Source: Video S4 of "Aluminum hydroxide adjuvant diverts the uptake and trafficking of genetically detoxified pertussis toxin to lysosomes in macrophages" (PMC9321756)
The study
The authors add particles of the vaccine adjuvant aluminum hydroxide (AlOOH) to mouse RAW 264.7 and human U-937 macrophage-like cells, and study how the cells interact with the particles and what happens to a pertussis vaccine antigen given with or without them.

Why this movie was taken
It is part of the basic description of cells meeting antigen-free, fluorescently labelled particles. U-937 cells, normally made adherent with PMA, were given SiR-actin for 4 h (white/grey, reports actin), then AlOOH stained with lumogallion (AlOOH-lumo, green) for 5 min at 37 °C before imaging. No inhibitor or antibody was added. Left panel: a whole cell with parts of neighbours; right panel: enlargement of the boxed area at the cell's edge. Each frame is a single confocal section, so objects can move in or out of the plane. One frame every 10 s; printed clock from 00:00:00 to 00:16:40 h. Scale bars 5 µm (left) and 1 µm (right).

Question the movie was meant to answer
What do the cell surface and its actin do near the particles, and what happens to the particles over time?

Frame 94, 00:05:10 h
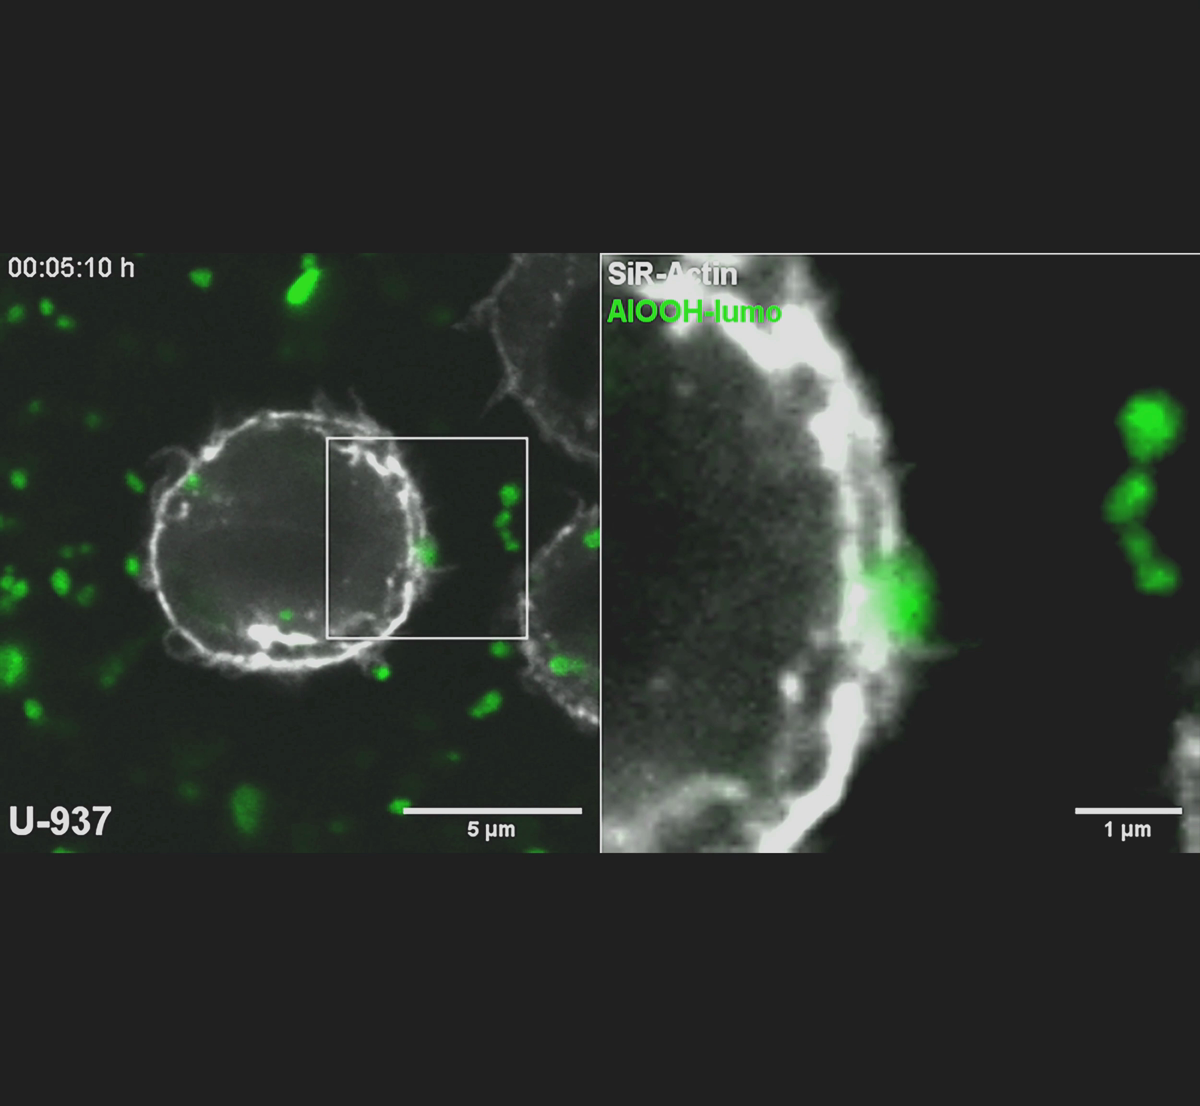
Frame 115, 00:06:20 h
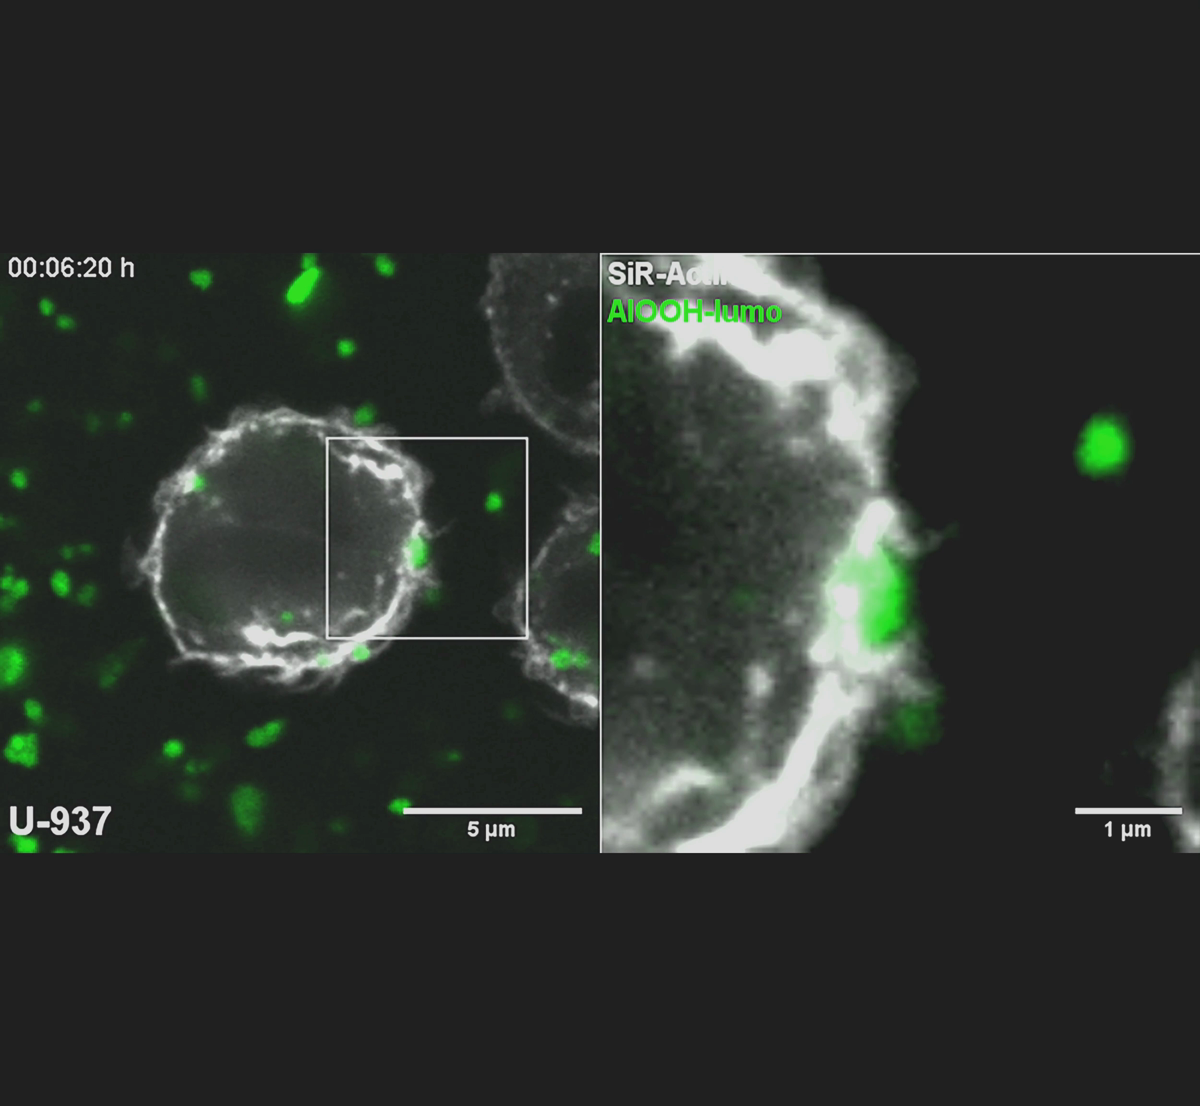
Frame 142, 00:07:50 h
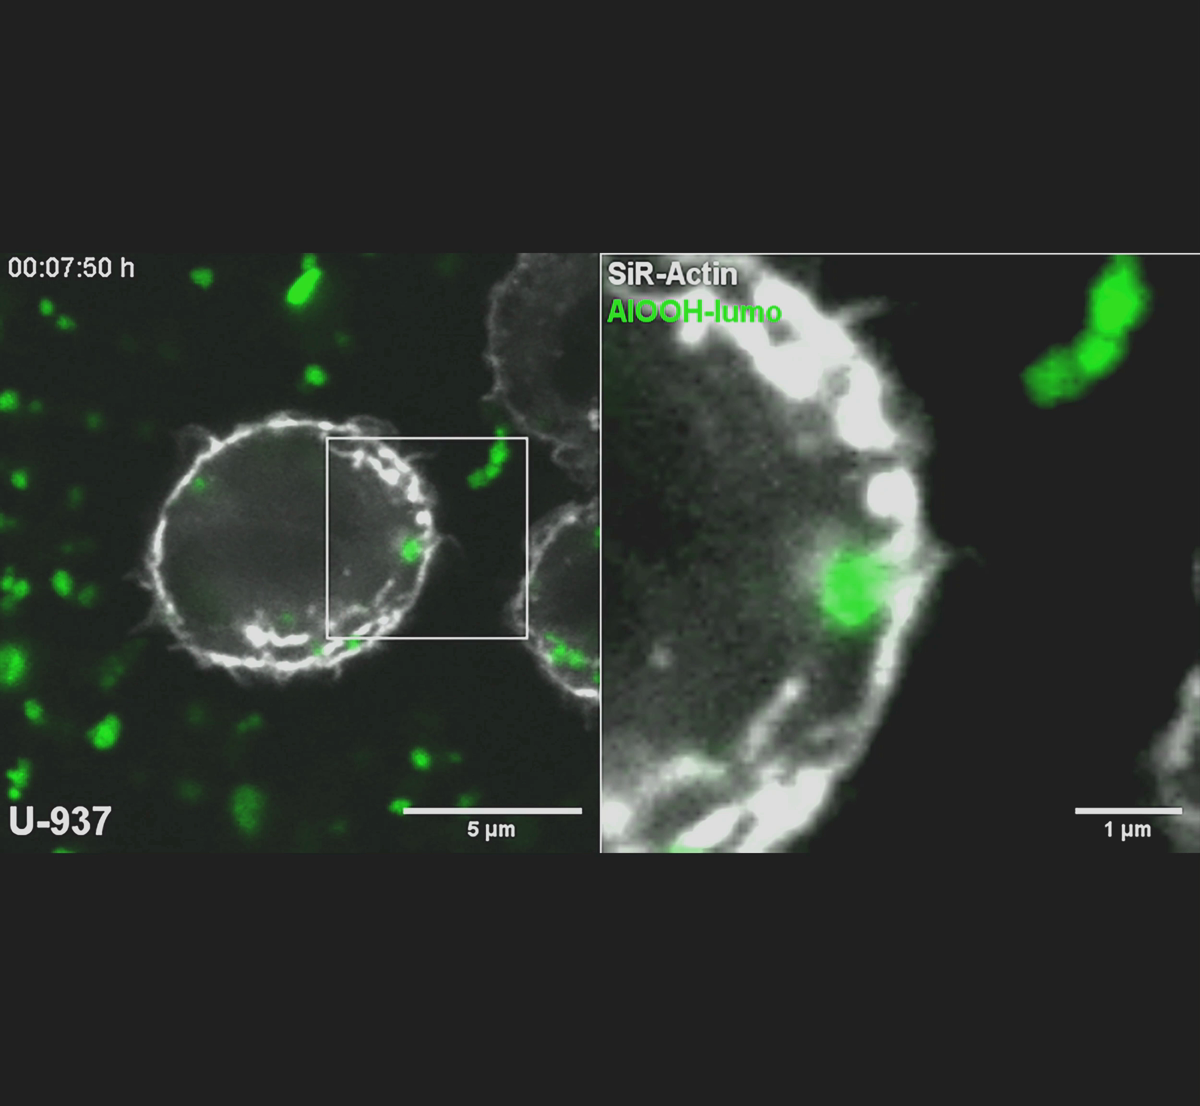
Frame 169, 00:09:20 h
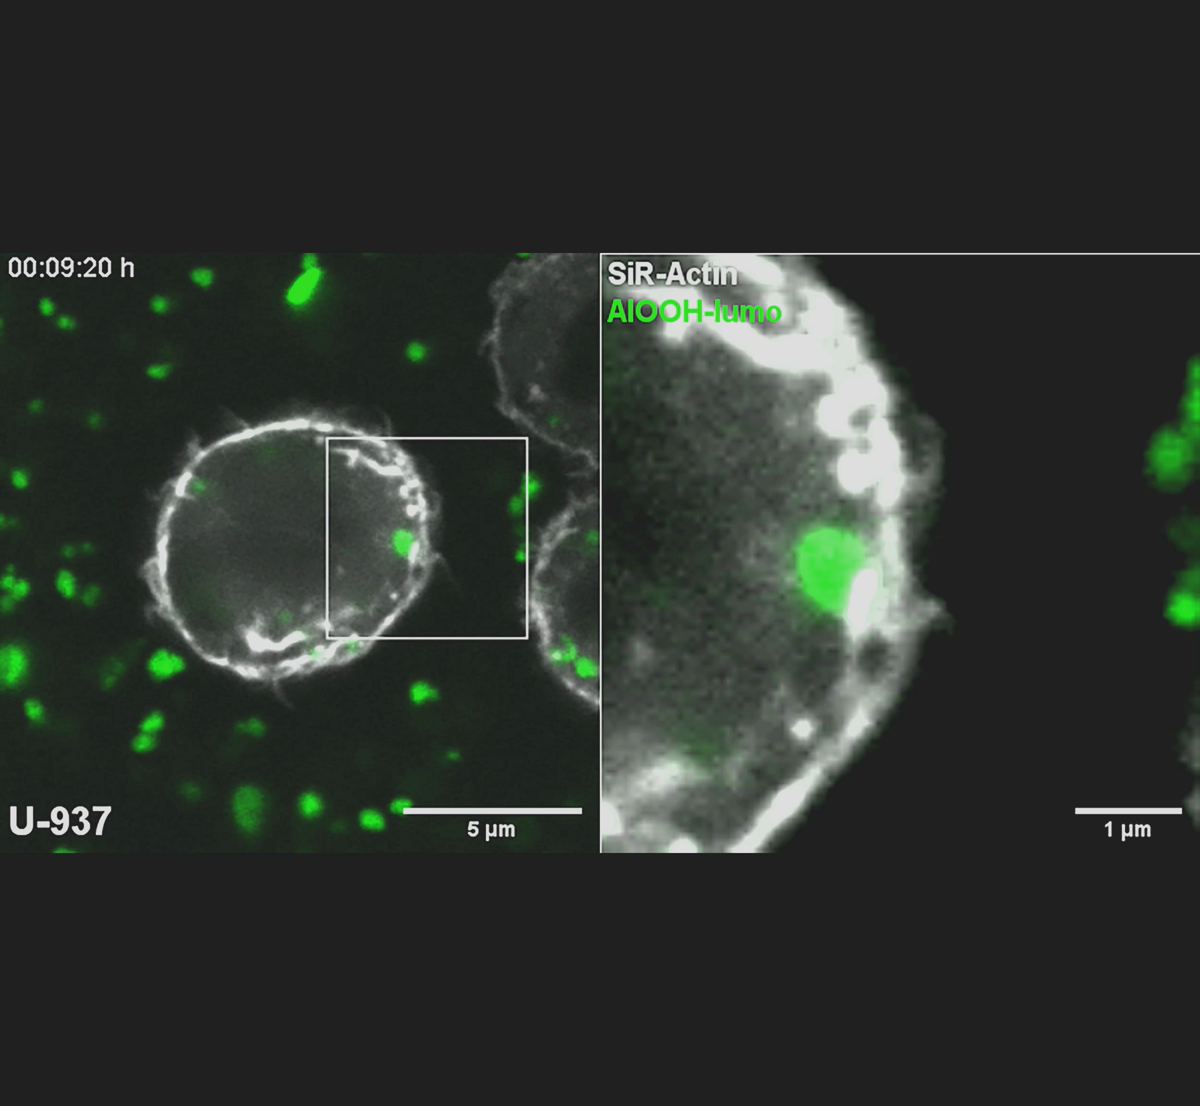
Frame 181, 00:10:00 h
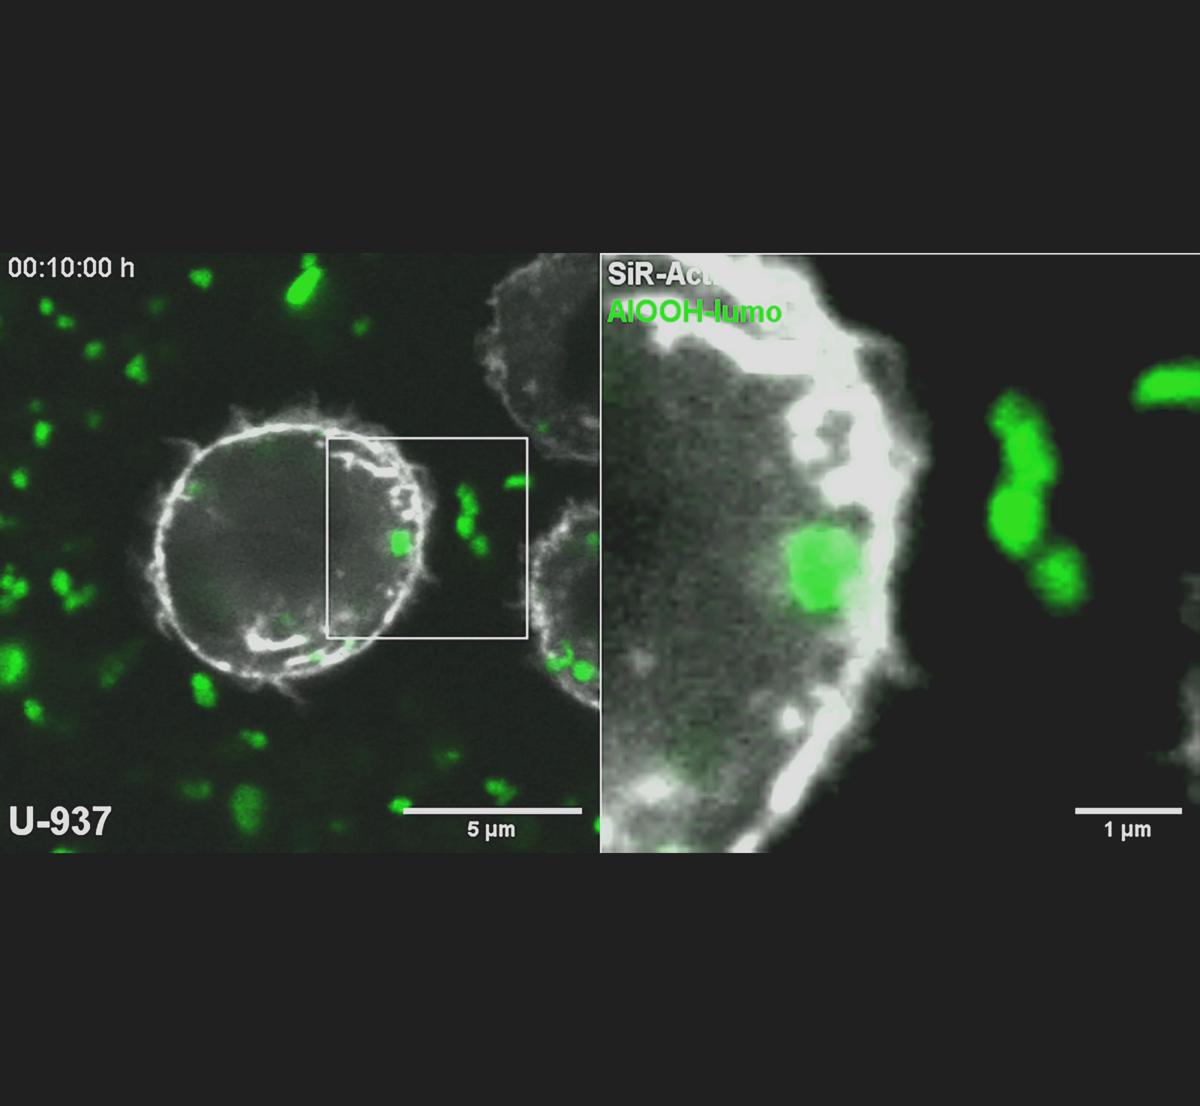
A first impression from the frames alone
The cup closes through an actin-poor arch that gains cortex only afterwards. Seen: by 06:40 an actin-rich arm projects past the particle. By about 07:00 a faint, smooth, actin-edged arch spans the bare outer face, with an actin-poor gap beneath it. By 07:30 to 07:50 the arch has become a continuous cortex outside the particle, while the dense actin at the cup base fades. Known: phagocytic cups usually close behind an actin-rich leading rim. Inference: the last step may be pressure-driven or membrane-driven, with actin arriving later, as in the bleb-like bulges this cell makes elsewhere. A ruffle or a rim entering the single section is an equally live alternative.

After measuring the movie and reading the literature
Thin membrane fold closes over a vaccine-adjuvant particle
In one cell, one faint arch appears outside one particle and brightens in actin as it moves inward, but two similar arches on the same cell edge have no visible particle under them, so this looks more like an ordinary fluid-gulping membrane fold than a special pressure-driven closing step, though the movie cannot prove which.

The tests that would settle this claim, a membrane marker, volume imaging and myosin or Arp2/3 inhibition, are absent from the movies opened. What follows rests on one closure in one cell.

The observation is real. A particle sits in an actin cup with its outer face bare until an arm and a lip project past it by 06:40. At 06:50 a faint smooth arc joins their tips, about 42 grey levels against a clipped background of 32, with no signal in a control area. It brightens to 77, 136, 189 and 196 while moving inward about 0.56 um. Focus is stable.

The interpretation, membrane or pressure first and actin later, is not supported. Actin is the only cell marker, so membrane without actin would be invisible, and a thin protrusion on this cell is as dim (36-41). Two similar arches on the same edge, chosen by eye, also start at 35 and brighten. No particle-level green lies beneath them, although one is only 0.52 um from the same particle. The sequence is therefore not special to closing over a particle, as far as three arches can show.

I favour a macropinocytic fold. The space inside all three arches sits at outside background, below nearby cytoplasm. In the U-937 brightfield movie, thin arched veils are followed by rings and internal vacuoles at the same edge, with 35 s gaps. Uptake in this cell line falls with EIPA, LY294002 and latrunculin A (Fig 4). That the brightening is a sheet folding into the section is inference.

Some measurements go the other way. Base actin behind the particle falls about 14% by 07:20, before most of its later loss; the base under arch B dips about 12% while that under A rises. Brightness inside the brightfield arches is mixed, matching medium in one and darker in others. Sudden appearance followed by inward movement also suits a bleb (PMC4632591). In the RAW-cell movie the one closure followed has a bright actin ring, so a faint early arch was not repeated over a particle. I put a fold at 0.75, a bleb at 0.12 and a rim from another plane at 0.11.

The paper reports engulfment by ruffling in 6-7 min. Its Figure 3a shows this event but has no still between 06:10 and 07:10. Macrophage ruffles curling or colliding to close are already described in 3D (PMC8355319); only this instance on an adjuvant particle is left as new.

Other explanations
(a) Bleb with delayed cortex, about 0.12. For: appears within one 10 s interval, then moves inward while brightening; blebs expand 10-30 s, re-form cortex, retract over 1-2 min (PMC4632591); base actin dips under the particle arch and B. Against: dark gap, only moderate evidence because black is clipped and SiR-actin reports filaments (deep cell interior is also 33-35); base A rises 116>140>169.6; a bleb from the cup base would not enclose a particle lying outside that base. (b) Actin-rich rim closing above or below and sweeping into the section, about 0.11, close kin of the favoured reading: the whole gap fills to 103-136 at frame 130, and the S3 closure has a bright ring. (c) Focus jump, compression or splice, about 0.02.

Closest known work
PMC8355319 (opened, passages) is nearest: lattice light-sheet imaging of macrophages, where most macropinosomes form by collision of adjacent ruffles and one form curls back to fuse with the plasma membrane. Same: a curved sheet closing at the surface. Differs: fluid uptake, other macrophages, membrane and PI3K reporters, no adjuvant particle. What is left as new: only the instance, one sheet seen closing over one AlOOH particle in a U-937 cell. PMC7616836 (opened, passages): lip or base closure by actin polymerisation and membrane tension, Dictyostelium. PMC8585483 (opened, passages): actin teeth and myosin-II-dependent closure on IgG targets. PMC4632591 (opened, passages): bleb timing. PMC3009604 (abstract only): bleb-associated viral macropinocytosis.

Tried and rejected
Automatic lumen detection gave too many false positives, so no arch rate is claimed and A and B are selected by eye. Focus jump, noise and duplicated frames rejected. Dark gap as proof of outside fluid: rejected as decisive. S2 interior brightness as proof of medium: measured and mixed. My first statement that base cortex does not fade under both comparison arches was too strong: it holds for A, while B dips about 12%. A true membrane-to-actin delay cannot be measured here. Searches for bleb-driven particle engulfment found no direct match.

